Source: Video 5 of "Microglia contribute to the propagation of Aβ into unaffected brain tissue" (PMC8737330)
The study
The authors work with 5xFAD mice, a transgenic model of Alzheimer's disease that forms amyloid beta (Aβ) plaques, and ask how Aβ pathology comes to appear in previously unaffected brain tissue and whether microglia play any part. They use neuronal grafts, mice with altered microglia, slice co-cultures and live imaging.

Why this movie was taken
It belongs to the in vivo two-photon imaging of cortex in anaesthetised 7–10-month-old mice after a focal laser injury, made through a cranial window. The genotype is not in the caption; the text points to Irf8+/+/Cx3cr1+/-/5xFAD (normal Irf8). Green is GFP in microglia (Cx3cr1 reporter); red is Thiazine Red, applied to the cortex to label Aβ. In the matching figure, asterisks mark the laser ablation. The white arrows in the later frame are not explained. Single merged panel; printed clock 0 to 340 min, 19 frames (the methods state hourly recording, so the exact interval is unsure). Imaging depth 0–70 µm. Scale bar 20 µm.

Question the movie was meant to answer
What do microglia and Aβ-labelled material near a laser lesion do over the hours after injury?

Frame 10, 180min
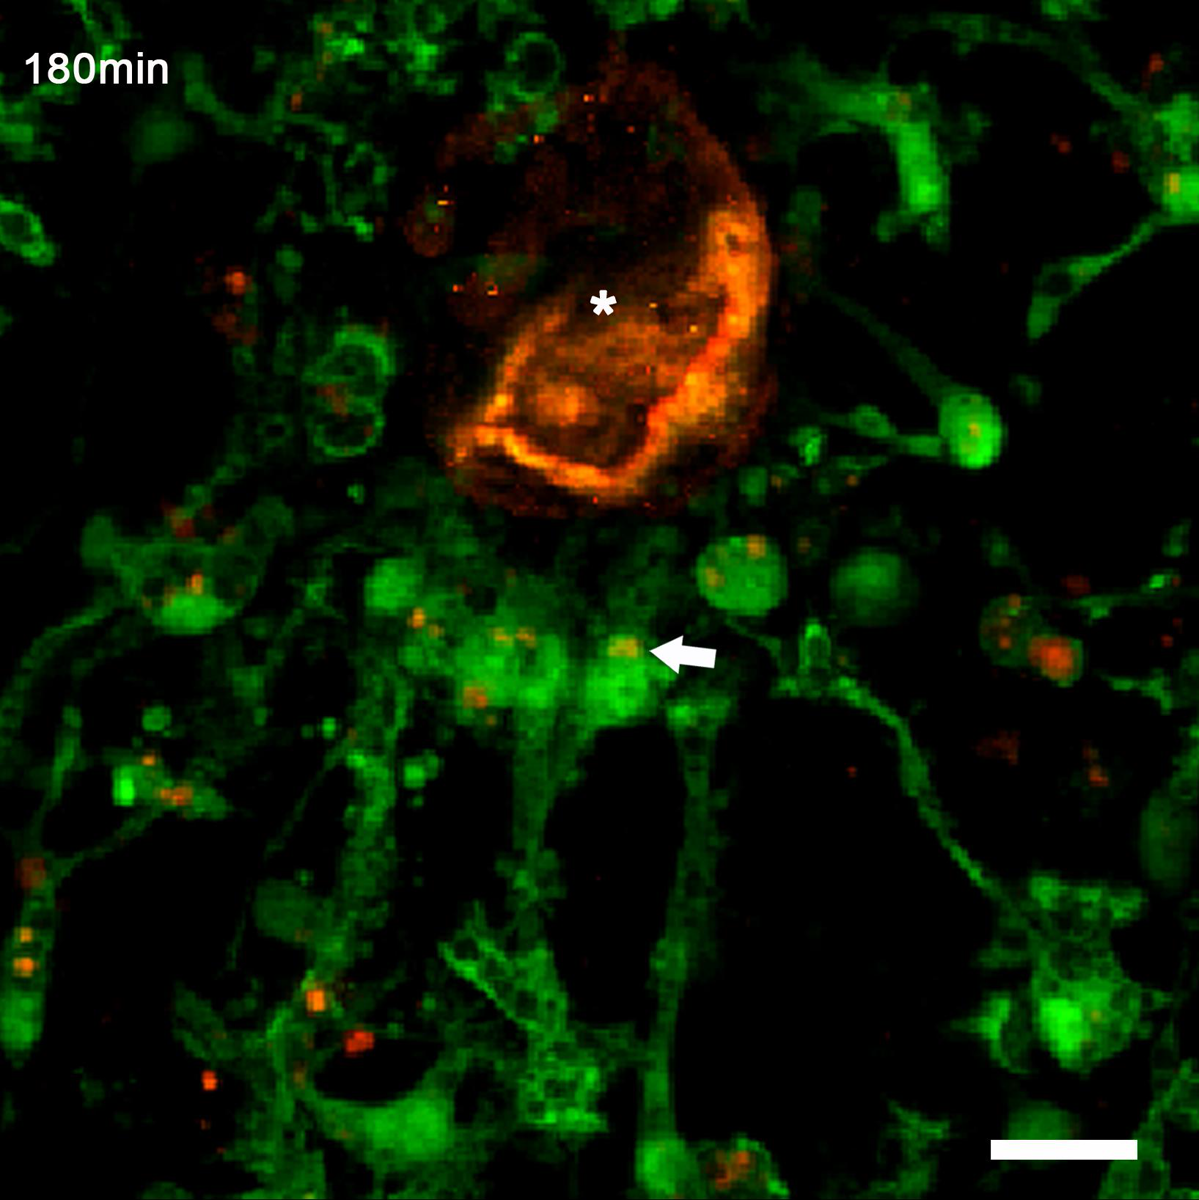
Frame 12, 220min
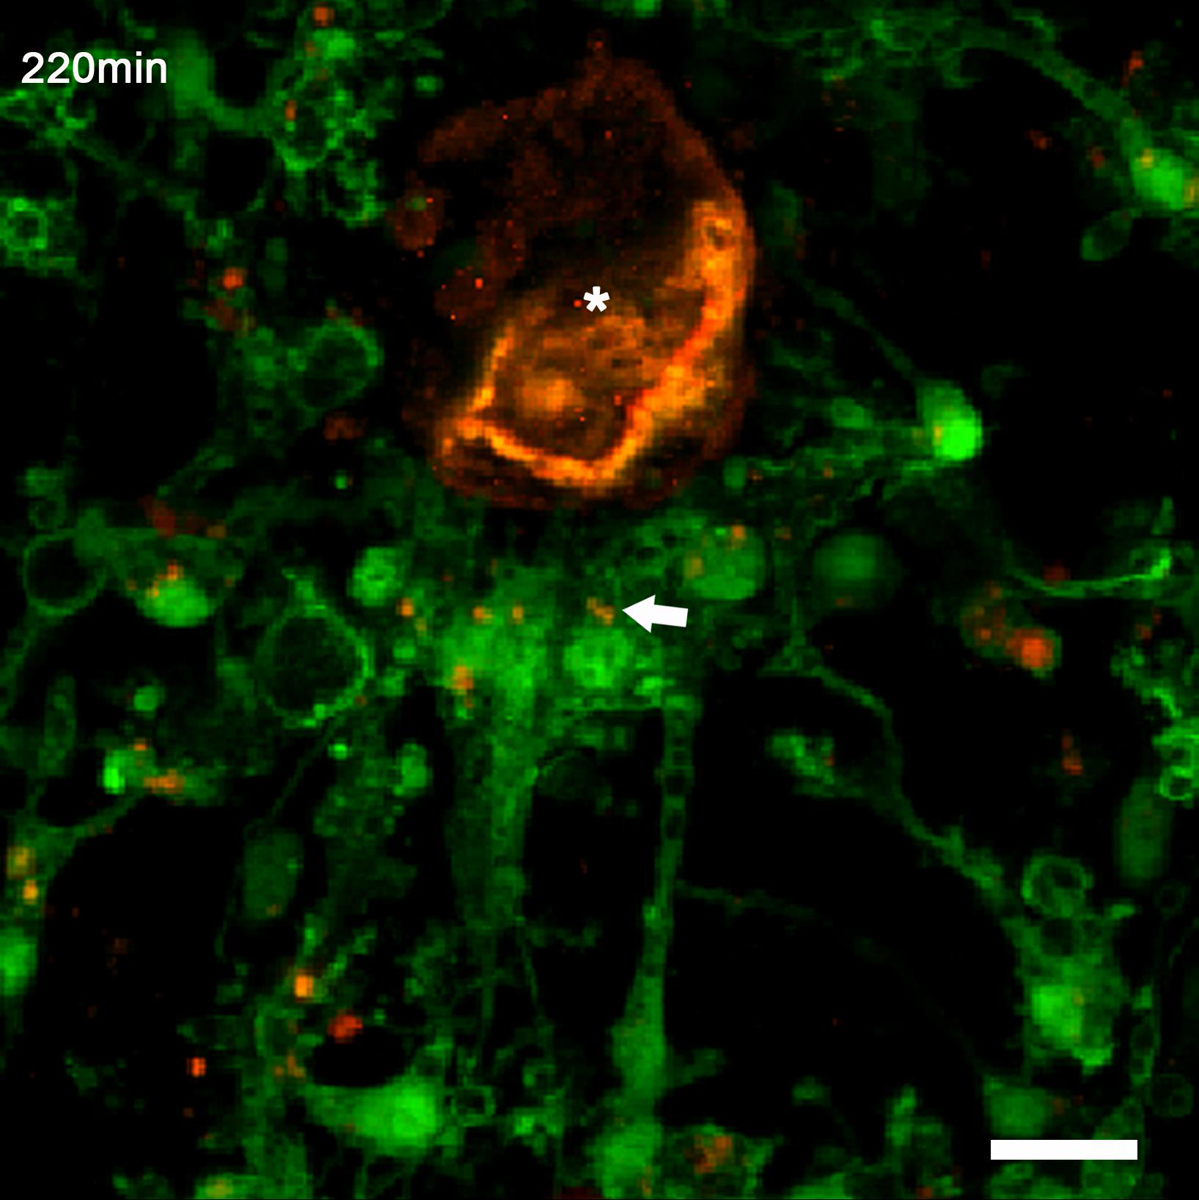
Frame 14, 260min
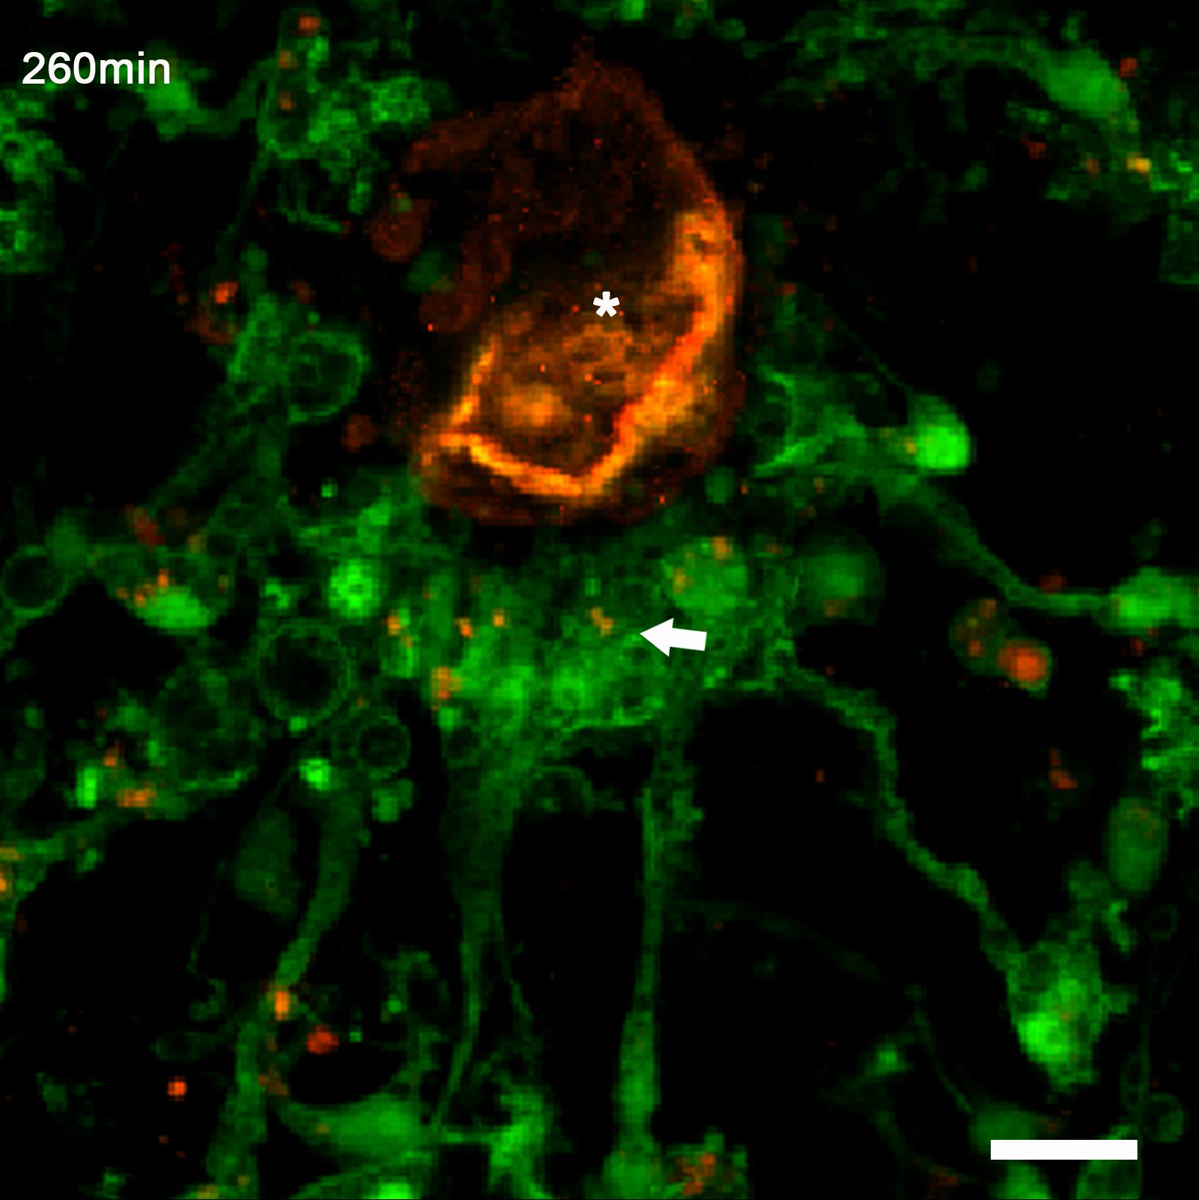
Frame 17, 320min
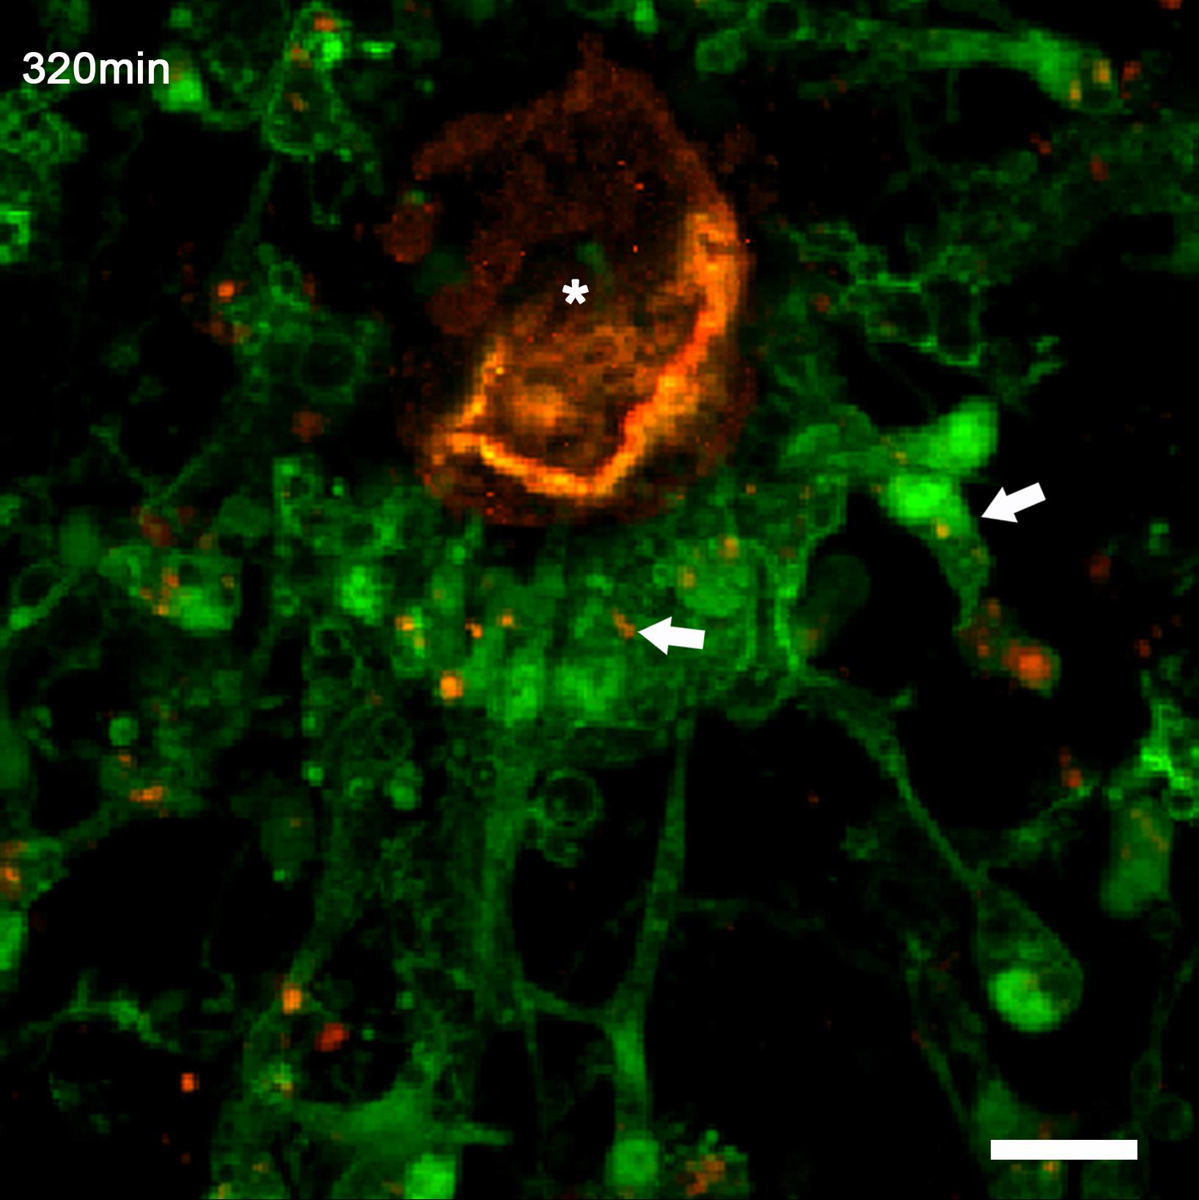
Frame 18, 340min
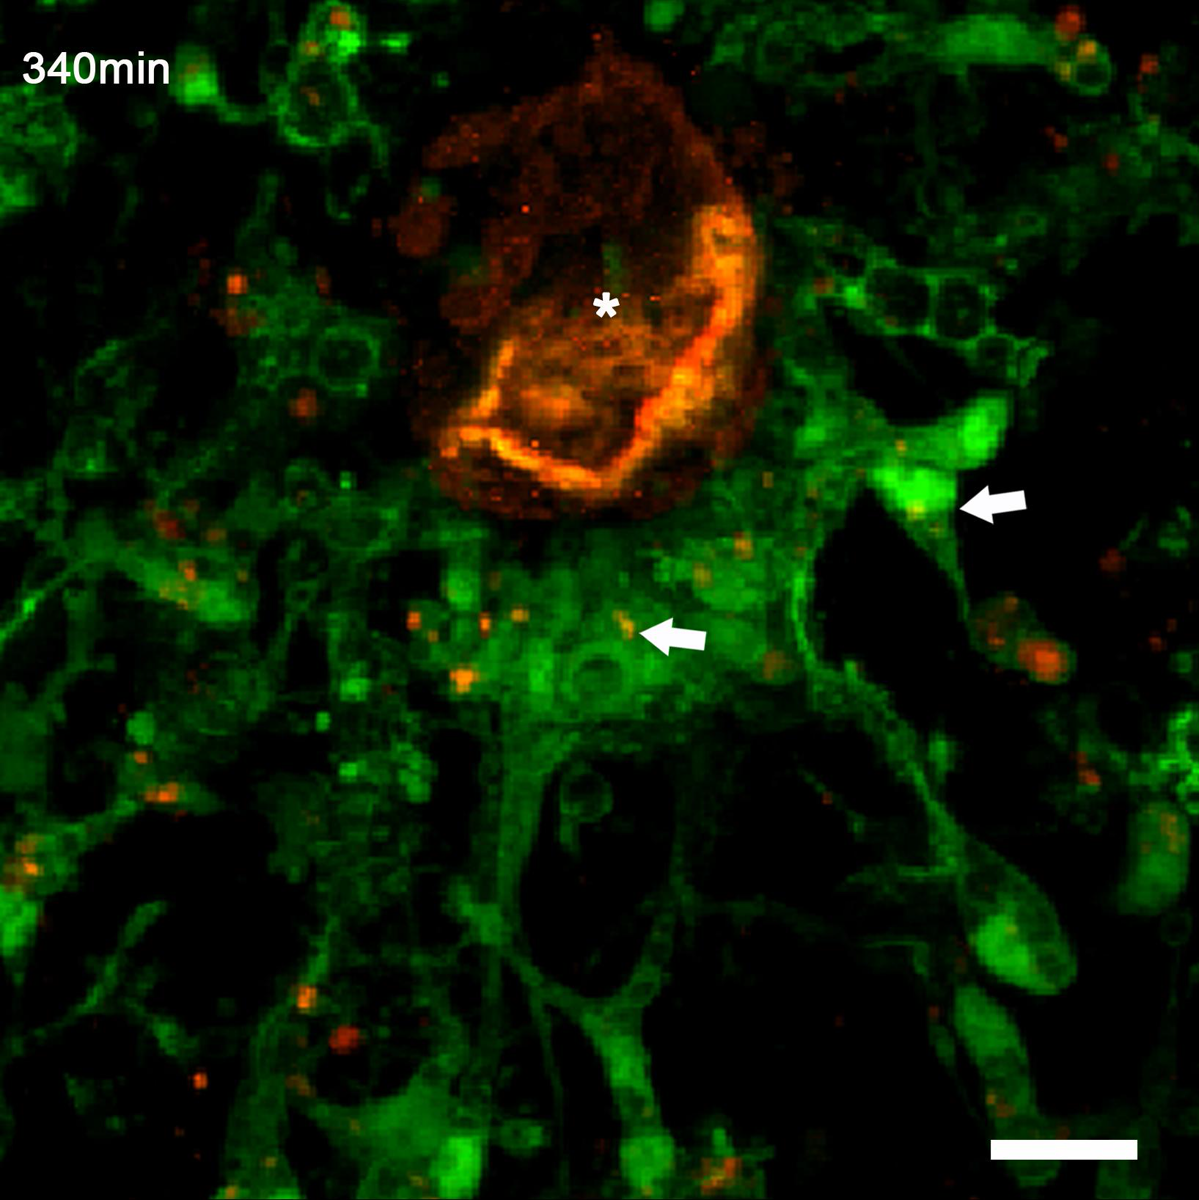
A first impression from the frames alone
A loaded microglia extends a process first, then its soma advances in an accelerating burst of up to about 1 µm/min. Seen: a process reaches the base of the side cell by about 260 min. The soma then moves about 12 µm and 21 µm in successive 20 min intervals, and only about 2 µm in the last one. The tail thins afterwards. Established: adult microglial somata usually move slowly, though injury can mobilise them, and some migrating neurons move in two steps (leading process, then nucleus). Inference: the process finds an anchor, probably on a microglia already settled, and the cell body is then pulled or squeezed along it. If so, process attachment gates soma transport, and averages from hourly sampling would hide these bursts.

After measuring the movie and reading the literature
Injury-drawn microglia reach out, then cell bodies follow
Near a laser wound in a mouse brain, a microglial cell carrying amyloid-dye material first had a long arm toward the wound and then moved its cell body along that path at up to about one micrometre per minute before slowing, a two-step way of moving already known for microglia.

The claim's key test, whether process attachment triggers the soma's burst, cannot be run on this movie, and the comparison that can be made goes against contact being enough. What survives is a description of movement in 3 of 3 arrow-marked carriers, all chosen by the authors.

Microglia usually answer a small wound with processes while cell bodies stay put. Here some cell bodies travel to the lesion carrying Thiazine Red-positive material. After removing field jitter of up to about 5 µm, the second carrier's soma moves 3.9, 12.6, 19.9 and 3.4 µm in successive 20 min intervals; a neighbouring cell moves at most 1.2 µm. Red puncta travel with the soma and none is left behind. The clock fits a six-hour session, giving a peak near 1 µm/min.

The process comes first. The later soma path is broken at 100-180 min and continuously green at 240 and 260 min, earlier than the reader said. The soma is off-field before 260 min, so its start cannot be timed.

The first carrier rises from 6.7 to 18.7 µm per interval, then slows to 1.6-3.1. The Video 6 carrier creeps at 0.4-2.9, then runs at 9-16 for five intervals, and its cargo stops. Fast runs are thus 3 of 3, acceleration 2 of 3, a clear process ahead of the soma 2 of 3, and a well-seen slow phase before the run 1 of 3. Video 3 is too short to test.

Two unmarked cells weigh against gating. The lower-right cell keeps a process reaching the cluster for two hours or more while its soma moves no more than 3.2 µm per interval; it starts to move, at 5-9 µm, only after 300 min. The side cell keeps lesion-directed processes and stays put. The carrier's own process runs past the side cell toward the lesion. Contact may be necessary, but it is not sufficient here; force is untested.

The source paper shows this cell moving but gives no soma kinetics: Fig. 3 has snapshots and counts, Fig. 2 early process speeds, Extended Data Fig. 9 fixed tissue, the supplement captions.

The mode is known. The nearest paper, PMC13476746, describes a leading process and then migration after cortical laser lesion in vivo, sampled every 4-6 h. PMC12782555 describes process extension, somal translocation and pauses in adult prion slices, and likens it to embryonic microglia. What is left is a short-interval soma speed in three selected cells in vivo, of modest interest.

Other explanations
1. Process attachment gates and triggers the burst (the reader's mechanism): about 5%. The required test, faster imaging plus cutting the process or blocking myosin II, cannot be run here. The available comparison goes against contact as a sufficient trigger: the lower-right cell has a process reaching the cluster in projection by about 80-180 min, yet its soma moves only 0.3-3.2 µm per interval until 300 min, then 5-9 µm. The side cell keeps lesion-directed processes from 80 min and moves 0.3-2.8 µm per interval to 300 min. Contact being necessary, with a further signal, remains possible.
2. Two cells or depth projection: about 5%. For: merged 0-70 µm projection, one 20 µm step. Against: continuous body, red puncta carried along, no soma left behind.
3. Field drift: excluded by landmark correction and control cell.
4. Wrong clock: Methods say hourly for 6 h. Hourly frames would span 17 h; the printed 340 min fits 6 h, so 20 min is about 90% likely (inference). If wrong, the peak is 0.33 µm/min.
5. Infiltrating monocyte rather than resident microglia: about 10%; Cx3cr1-GFP cannot separate them. Ccr2 loss did not change migration in a similar lesion.

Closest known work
Nearest: PMC13476746 (Glia 2026; opened). Adult Cx3cr1-GFP cortex, laser lesion, in vivo two-photon: migrating cells form one leading process, retract others, then migrate. Differs: images every 4-6 h, mean 3.1 µm/h, distant cells start at about 8-12 h, no short-interval runs, no Aβ cargo.
PMC12782555 (eLife 2026; opened): prion-infected adult slices every 5 min; processes extend, somas translocate along some, with pauses; mean 13-19 µm/h. It likens this to embryonic microglia (Smolders 2017, not opened), quotes 25-36 µm/h in development (Eyo 2016, not opened), and says its own sampling underestimates speed. Differs: ex vivo, no focal lesion.
Opened, no such kinetics in the passages read: PMC13365027, PMC10629543 (36), PMC9674339 (21), PMC8732885 (29), PMC3398896 (30).
Abstracts only: PMC11790904, PMC7490296, the same two-step scheme in neurons.
Left as new: 20 min soma speeds during runs in adult lesioned 5xFAD cortex in vivo, in three selected cells.

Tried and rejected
Whole-lesion phase correlation as drift reference (lesion changes; local doublet used). Drift (rejected by control). A burst unique to this cell (rejected: 3 of 3 marked carriers). Side cell as process end point (rejected at high gain). Contact as a sufficient trigger (went against: lower-right cell and side cell). General acceleration (only 2 of 3). Process at 80-120 min reaching the doublet as an earlier probe of this cell (parent soma off-field; not assigned). Video 6 round cell as landmark (unstable; left red blob used). Video 6 cargo at 180-200 min (11.9 then 4.3 µm) reflects switching between puncta, so those two steps are not used.

